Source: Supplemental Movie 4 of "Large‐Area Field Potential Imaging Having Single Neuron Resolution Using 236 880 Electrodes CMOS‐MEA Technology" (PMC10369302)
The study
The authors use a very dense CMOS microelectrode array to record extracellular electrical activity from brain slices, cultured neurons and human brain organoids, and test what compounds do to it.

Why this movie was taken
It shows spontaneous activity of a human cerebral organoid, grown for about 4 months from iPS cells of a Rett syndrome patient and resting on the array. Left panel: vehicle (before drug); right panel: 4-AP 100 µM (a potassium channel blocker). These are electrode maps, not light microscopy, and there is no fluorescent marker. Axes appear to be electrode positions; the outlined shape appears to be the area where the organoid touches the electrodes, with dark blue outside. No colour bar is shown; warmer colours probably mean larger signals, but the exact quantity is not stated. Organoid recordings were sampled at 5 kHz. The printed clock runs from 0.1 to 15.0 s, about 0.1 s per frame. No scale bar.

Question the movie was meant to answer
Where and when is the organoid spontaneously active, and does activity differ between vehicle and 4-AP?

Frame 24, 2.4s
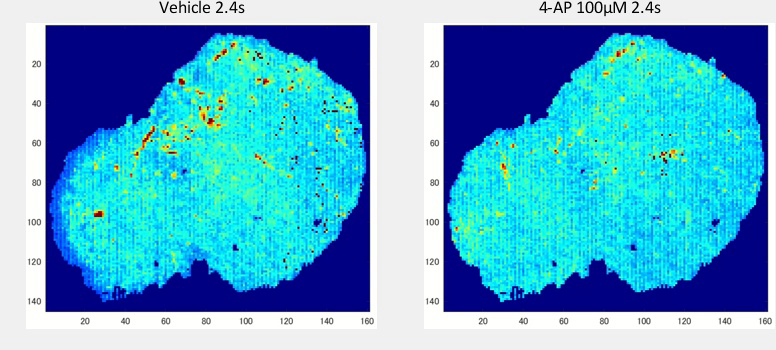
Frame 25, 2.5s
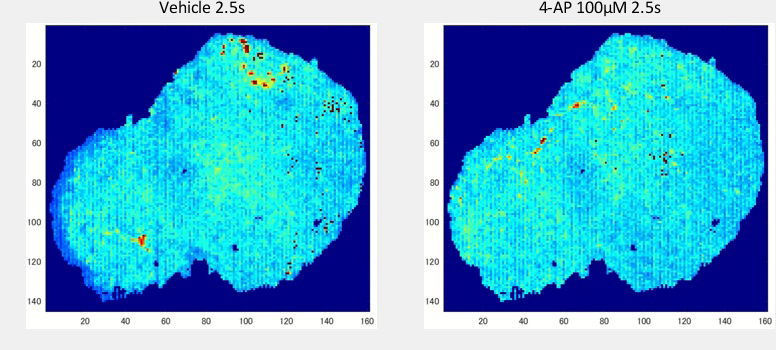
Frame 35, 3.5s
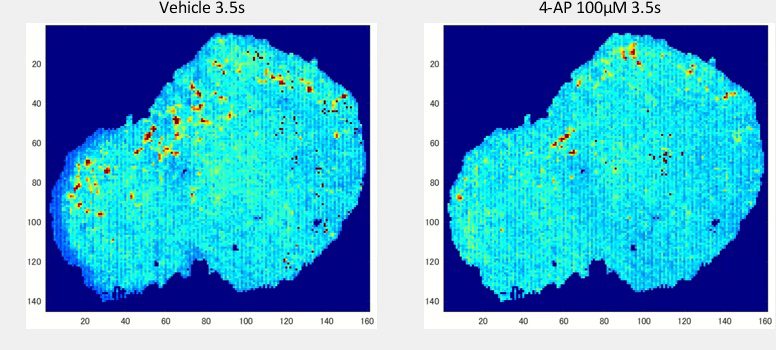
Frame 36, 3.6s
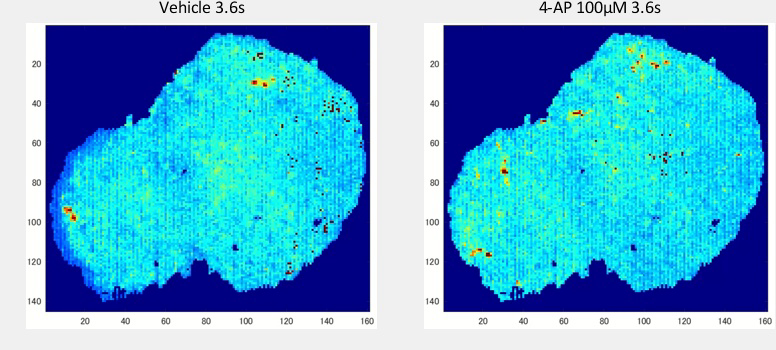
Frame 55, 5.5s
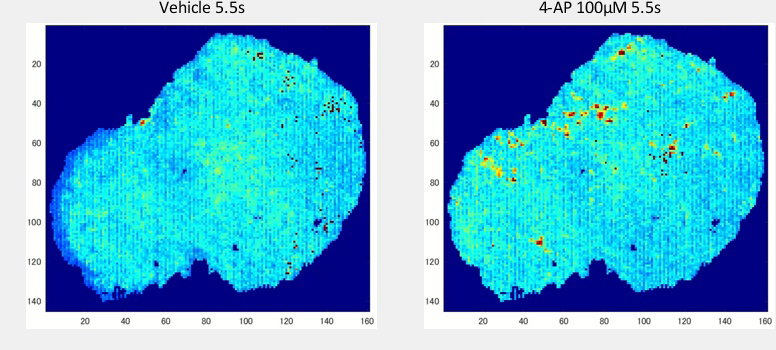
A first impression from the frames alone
A deep smaller-lobe group fires one 0.1 s step after the hub, in bursts and in isolated hub events. Seen: the hub region is active at 2.4, 5.8, 13.4 and 14.2 s without an evident deep-group discharge, and the deep group fires at 2.5, 5.9, 13.5 and 14.3 s. At 11.4 s my notes record the arc beside the hub, and at 11.5 s a weaker streak lies at or next to the deep site. The pairing holds at 13.4-13.5 s, when no network burst follows. It fails after 3.5 s, since the deep site is quiet at 3.6 s. With 4-AP the order is looser: 13.4 then 13.5 s fits, but both fire within the same frame at 2.6 and 10.7 s, and the deep group also fires without the hub at 6.4 s. Inference: this could be a delayed feed-forward link through several synapses, or release from inhibition, hidden inside apparently simultaneous bursts. The notes treated these as separate coincidences. Shared input with different delays also fits, and I picked the pairing after seeing the movie.

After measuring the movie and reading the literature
A distant spot fires 0.1 s after the hub
In 15 s from one untreated Rett-patient brain organoid, a small area in the smaller lobe lit up one 0.1 s frame after an active centre about 1.7 mm away in six of its seven discharges, but not always on the same electrodes, and the order was not clearly seen with a potassium-channel blocker.

The organoid has two lobes. Near the notch lies an active centre, the hub; deep in the smaller lobe lies an isolated spot. The reader saw the spot light one 0.1 s frame after the hub and suspected a delayed link. No test of cause is possible here: the movie has no stimulation, no synaptic blockers and no time finer than 0.1 s. With 4-AP, the only second condition, the order is not clearly present.

In the vehicle half the order itself is seen. I converted colours to numbers and counted bright electrodes. Of seven discharge onsets at the spot, six come in the frame right after a hub onset, none in the same frame, and one at 5.7 s comes before the hub, which the reader missed. Three of the six follow local hub events outside bursts. Seen from the hub, six of nine onsets are followed; the one at 3.5 s is not. Because the pair was picked after viewing, I ranked 6,130 ordered pairs of distant places: hub-to-spot came top, and no pair was as strong in 500 local shuffles of frame order at each of three window sizes. Chance is unlikely, but this is seven events in 15 s.

The relation is between places, not proven cells. At 8.8 and 11.5 s neighbouring electrodes fire at the spot; the same footprint follows the hub in four of five appearances and in one of three isolated events. The hub also shows a compact core in bursts and a ring in isolated events. A third site lights one or two frames after the isolated hub events, but it is often active and I did not test it against chance.

If frames cover the whole 0.1 s, which the background and event rates suggest but the paper does not state, the delay probably exceeds 60 ms over about 1.7 mm (inference). Published organoid axons (0.41 m/s) would need about 4 ms, and organoid couplings peak near 5 ms. A multi-step route and a hidden common driver both fit. With 4-AP, denser firing could hide an order or the order could be lost; these cannot be separated.

Figure 11 and the supplement do not report the order of these sites. The nearest paper opened, PMC12392918, measures propagation across organoids on this type of array. What is left is one new instance, in one organoid. The authors' 153.6 s at 5 kHz, from which this clip appears to come, could test it.

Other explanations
1. Common drive from an unseen source with different delays: about 0.3. For: deep fires alone at 5.7 s, footprints vary, only the contact face is seen. Against: nothing here excludes it.

2. Chance in a short clip: about 0.15. For: 7 events; pair picked after viewing; no clear repeat with 4-AP. Against: search and shuffles; a third isolated pair not in the reader's list.

3. Display artefact: about 0.07. Against: in isolated events the hub is almost dark when deep lights (8 and 22 hot pixels at 88 and 135); other smaller-lobe sites fire in the hub's frame in bursts, so there is no fixed spatial offset. For: what a frame summarises is not stated. A steady offset background (CV about 0.05) and event rates of 0.47 and 1.4 Hz, compatible by eye with the count map, suggest a whole-window amplitude. But 8,640 large negative excursions against 32,042 positive in vehicle, and 20% of hot pixels staying hot in the next frame, were not resolved; stuck pixels and a persistently active site are likely but unproven causes.

4. Release from inhibition: about 0.03; untested.

5. Direct axon or single synapse: unlikely if frames cover 0.1 s, since most pairs would then share a frame.

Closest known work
Nearest opened: PMC12392918 (same group, 2025; passages read). Same: propagation velocity and area across cortical organoids on this type of array; stronger inter-regional coupling with 4-AP in one assembloid (spikes within 100 ms). Differs: the passages I read give no ordered site pair and no isolated local hub events. Left as new: one ordered pair of places at about one 0.1 s frame, in and out of bursts, in one organoid.

PMC9338020 (passages read): directed couplings in organoid slices, mean latency about 5 ms, window +/-20 ms; a lag near 100 ms lies outside it.

PMC9474390 (passages read): axonal velocity 0.41 m/s; short- and long-range transfer-entropy links; in the passages read, no named delayed pathway.

Not opened, abstracts only: PMC4815764 (repeating patterns and sub-population propagation in synchronised bursts), PMC6554329 and PMC3704672 (reproducible burst initiation and leader neurons in cultures). A remembered organoid firing-sequence paper was not found and not tested.

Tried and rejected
Spatial time offset or simple ghosting of the hub: disfavoured. Order made by bursts alone: disfavoured, three pairs lie outside bursts. Post-hoc choice of pair: survives all-pairs ranking and shuffles. One fixed deep neuron or group: not supported throughout. One hub ensemble: not supported, core and ring differ. Clear 4-AP replication: not found. A three-site chain: not tested against chance. Frames as brief snapshots: disfavoured, not excluded. Other movies: no organoid.

